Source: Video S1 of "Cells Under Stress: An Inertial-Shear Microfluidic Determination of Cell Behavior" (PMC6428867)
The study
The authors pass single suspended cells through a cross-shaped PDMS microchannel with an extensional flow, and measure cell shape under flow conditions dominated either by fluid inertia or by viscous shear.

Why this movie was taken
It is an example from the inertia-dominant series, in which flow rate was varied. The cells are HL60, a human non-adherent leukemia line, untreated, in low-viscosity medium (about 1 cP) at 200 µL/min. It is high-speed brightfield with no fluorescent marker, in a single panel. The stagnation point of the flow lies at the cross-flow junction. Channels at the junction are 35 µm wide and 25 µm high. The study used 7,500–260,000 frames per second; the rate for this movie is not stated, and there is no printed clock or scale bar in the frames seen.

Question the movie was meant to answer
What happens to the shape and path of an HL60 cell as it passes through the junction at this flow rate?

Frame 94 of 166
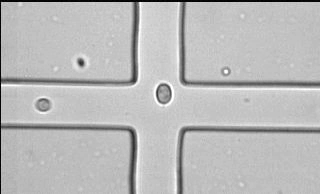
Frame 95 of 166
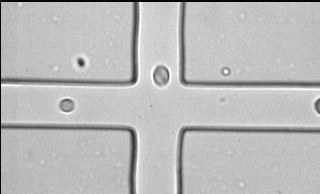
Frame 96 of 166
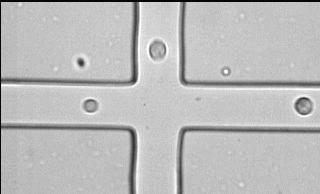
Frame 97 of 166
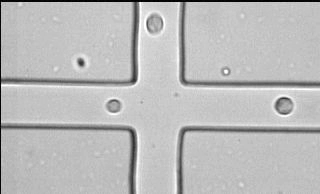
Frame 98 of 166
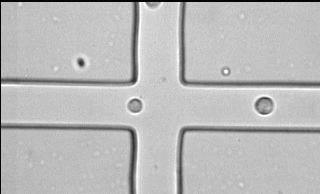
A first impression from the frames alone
Bodies from opposite inlets swap sides of the outlet, and the inlet with slower cells sends them across to the far wall: swirl fits better than unequal inflow. The notes leave two explanations open, inertial swirl or unequal inflows. The frames favour swirl. Cells from one inlet approach at about 15-16 µm per frame, against 17-18 from the other. If the faster cells meant a stronger inflow, the dividing plane would shift toward the slower inlet and bodies would be pushed to that side. Instead the slower inlet's cells cross the midline to the opposite wall (frames 104-109, 109-114, 123-128). Small particles from the faster inlet end on the other side (frames 146-147). Debris from the slower inlet and a faint particle, probably from the faster inlet, lie on opposite sides of the same outlet at frame 123, each past the midline from its likely source. Two particles approaching from opposite inlets at frames 29-31 are probably the two seen on either side of the midline at frame 34. A simple imbalance should move everything one way; rotation about the outlet axis moves bodies both ways, depending on depth. Swirl in inertial cross-slot flow is known. What is new here is that it may act on every cell's path and so on the apparent deformability readout. Particle identity across skipped frames is inferred.

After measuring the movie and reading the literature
Fast cross-flow sends cells across the exit channel
In this fast cross-shaped channel 14 of 25 tracked cells and particles left clearly on the far side of the exit from where they came in, which fits a corkscrew vortex already known for such channels, although the rotation itself cannot be seen in a single-plane movie.

What cannot be tested comes first: there is no depth view, no bead control and no same-chip flow series, so rotation about the exit axis is inferred.

Opposing jets should send a cell from the left inlet down the left half of an exit. In this movie 14 of 25 tracked bodies leave clearly past the midline and 3 on their own side. It splits by kind: 4 of 4 right-inlet cells cross, 9 of 14 particles cross, but only 1 of 7 left-inlet cells finishes across. Left-inlet cells leaving by the top pass the midline, then return and finish left, 5 of 5. So cells do not simply swap sides, as the first reader wrote, and the pair offered as an example at frames 29-34 did not swap.

Crossing runs both ways in one exit: in the lower one a left particle ends right and, a few frames later, a right particle ends left. Unequal inflow should shift everything one way. All eight cells leaving by the top do finish left, which alone would suit that rival, but four of five left-inlet particles in the same exit finish right. The fastest specks are equally fast from both sides, though that is one speck per side.

A scripted test asked which large bodies cross and then swing back: 8 of 11 here, 7 of 9 and 7 of 7 in the two faster movies, and 2 of 17 in two thick-medium movies. Thick-medium bodies still crossed slightly in 6 of 17, by less than a tenth of the channel width. Those movies differ in more than inertia, so the contrast supports swirl without isolating its cause. Estimated Reynolds number is 56-111.

The paper's searched text and supplements do not mention swirl; the figures viewed show planar flow, deformation and a thick-medium path. The behaviour is nonetheless known: a 2023 simulation in nearly the same geometry shows vortex-driven oscillating paths, cites this paper, and points to the same oscillation in earlier cell videos.

What is left is small. Left-inlet cells looked more elongated in the junction than right-inlet ones (7 against 4, p = 0.024), but two right-inlet cells stretched comparably just downstream, slowing differed, and only 2 of 11 cells pass the paper's filter. That is a hint, untested. Overall: real paths, swirl the likely reason, already described elsewhere.

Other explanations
1. Unequal inflow: about 5%. For: right cells slower, and all 8 cells leaving by the top finish left of midline, which alone would look like a one-way shift. Against: left particles end right in the same outlet (4 of 5), and the fastest particles match.
2. Particle inertia carrying bodies past centre: about 4% as sole cause. Might explain overshoot of large cells; does not explain tiny particles that remain on the far side.
3. Shifted or tapered walls: about 3%. Midlines differ by about 3 px top to bottom; a fixed offset cannot send bodies both ways.
4. Contact between cells: about 1%; seen at frames 26-28 only.
5. Mistaken identity of faint specks: possible for a few of the 14 particles, not for the 11 cells.

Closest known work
Nearest: PMC10372015 (opened), Kechagidis 2023. Same: cross-slot, depth/width 0.6, Re 120, steady vortex, particles crossing and oscillating in top view; it cites the present paper and says the videos of Gossett 2012 (beads, droplets, cells) and Zhang (glass beads, Re 80) oscillate likewise. Differs: one rigid simulated sphere. Left as new: only that these particular HL60 movies show it, with counts, and an untested inlet difference in deformation.
PMC12087746 (opened in passages): spheroids in a single cross-slot vortex above a critical Re; millimetre scale.
PMC6445007 (opened): deformability cytometry; no match for oscillation or vortex.
Haward 2016 and Gossett 2012 were not opened; known only as cited.

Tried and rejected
First automatic linking broke at the junction and gave mostly noise in mmc3/mmc4. Many a check tracks are wall noise; 18 were kept by hand. A large-body linker replaced hand reading for the swing-back test; one mmc6 track (f200-218) jumps and is unreliable. Frame 29-34 pair tested and rejected as a swap. My earlier wording that crossing disappears at 33 cP was too strong: shallow crossing remains in 6 of 17. Handedness and steadiness of the vortex untestable.

